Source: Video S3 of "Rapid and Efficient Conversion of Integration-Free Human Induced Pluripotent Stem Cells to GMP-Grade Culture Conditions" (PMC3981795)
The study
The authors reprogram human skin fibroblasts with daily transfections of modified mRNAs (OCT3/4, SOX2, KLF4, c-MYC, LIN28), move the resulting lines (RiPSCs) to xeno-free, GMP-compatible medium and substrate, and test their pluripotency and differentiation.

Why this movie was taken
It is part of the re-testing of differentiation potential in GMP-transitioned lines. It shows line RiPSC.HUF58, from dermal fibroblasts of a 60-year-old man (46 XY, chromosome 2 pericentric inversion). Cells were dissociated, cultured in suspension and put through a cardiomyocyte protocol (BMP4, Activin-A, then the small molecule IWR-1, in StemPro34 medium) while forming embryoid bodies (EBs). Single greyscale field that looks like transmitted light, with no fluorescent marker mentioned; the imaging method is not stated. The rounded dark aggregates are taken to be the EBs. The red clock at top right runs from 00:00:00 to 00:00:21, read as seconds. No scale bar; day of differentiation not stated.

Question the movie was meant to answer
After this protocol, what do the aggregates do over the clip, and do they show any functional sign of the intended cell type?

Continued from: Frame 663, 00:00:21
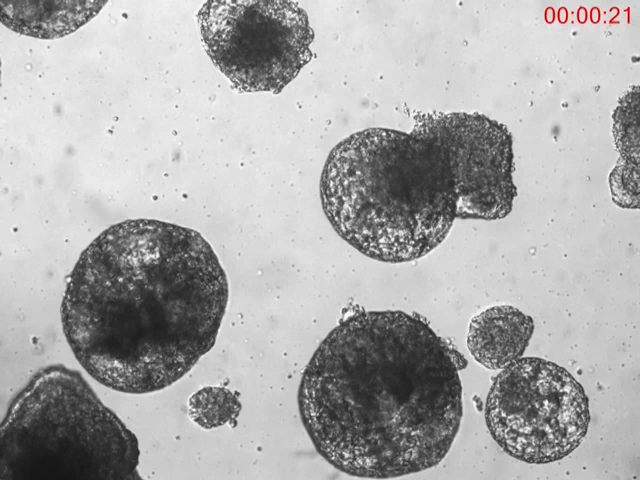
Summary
These embryoid bodies are cadherin-bound clusters of differentiating human iPSCs. In other human pluripotent cultures, BMP4 and Activin-A induce mesoderm and Wnt inhibition by IWR-1 favours cardiac progenitors. Working cardiomyocytes then depolarise spontaneously, spread the impulse through gap junctions and shorten together as released calcium lets myosin pull on actin.

Much of the field twitches, each body by only about 1 to 2% of its width. The smooth lobe of the fused pair beats four times, at about 0.8, 7.5, 14.2 and 21.1 seconds, pushing its squarer partner outward each time and then recoiling. The mottled body beats at about 6.9, 11, 15 and 19.2 seconds, tugging the small body attached to it. The large rounded body beats six times, mostly nearly four seconds apart but once after two. The ragged, dark-cored body is fastest, with ten twitches 2 to 3 seconds apart. The body at the field edge and the big dark body beside the mottled one twitch less regularly. The tiny cluster and the body at the opposite field edge never twitch. The large body also creeps slowly toward the pair, partly in steps around its beats.

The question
Yes: several aggregates show a functional sign of heart muscle, namely local, reversible and repeated contractions at fixed sites. The clearest are the fused pair's lobe at 00:00:00, 00:00:07, 00:00:14 and 00:00:21, and the mottled and large rounded bodies together at 00:00:11. Still neighbours and different timing from body to body rule out stage movement or shaking. The distortions repeat in pattern and are visible in sharp frames, so compression isn't their cause, although it can mimic internal crowding. The movements are very small, and some of the faintest twitches are near the limit of what can be seen. Movement alone can't identify cardiomyocytes, and 21 seconds can't show that the still bodies lack them.

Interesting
1. Each beating body keeps its own rate, from about 9 a minute in the fused lobe to about 26 in the ragged body. Human embryonic stem cell-derived bodies made with BMP4 and Activin-A have averaged about 48 to 66 beats a minute [PMC5253508], so these are slow. Cooling on the microscope could contribute, since warming speeds iPSC-derived cardiomyocytes [PMC10098744], but it would affect all bodies together and can't by itself explain the spread. Differences in pacemaker cells are likelier for that, which is a guess. Longer recordings at 37 °C with calcium imaging and isoproterenol would test both.

2. The large rounded and big dark bodies sometimes wait about two seconds and sometimes about four. Their pacemakers may fire every two seconds while some impulses fail to reach the contractile patch, as in exit block. This is speculative with so few beats. Calcium or voltage mapping would show whether silent impulses occur between visible twitches.

3. The squarer partner moves as a nearly rigid block with the lobe, and the small body is tugged by the mottled one, probably passively. Contact might also couple muscle if both partners had it: compressed pairs of human cardiac spheroids began beating in synchrony through mechanical coupling [PMC8313529]. Calcium mapping, connexin-43 staining and a gap-junction blocker would separate passive pushing, mechanical coupling and electrical coupling.

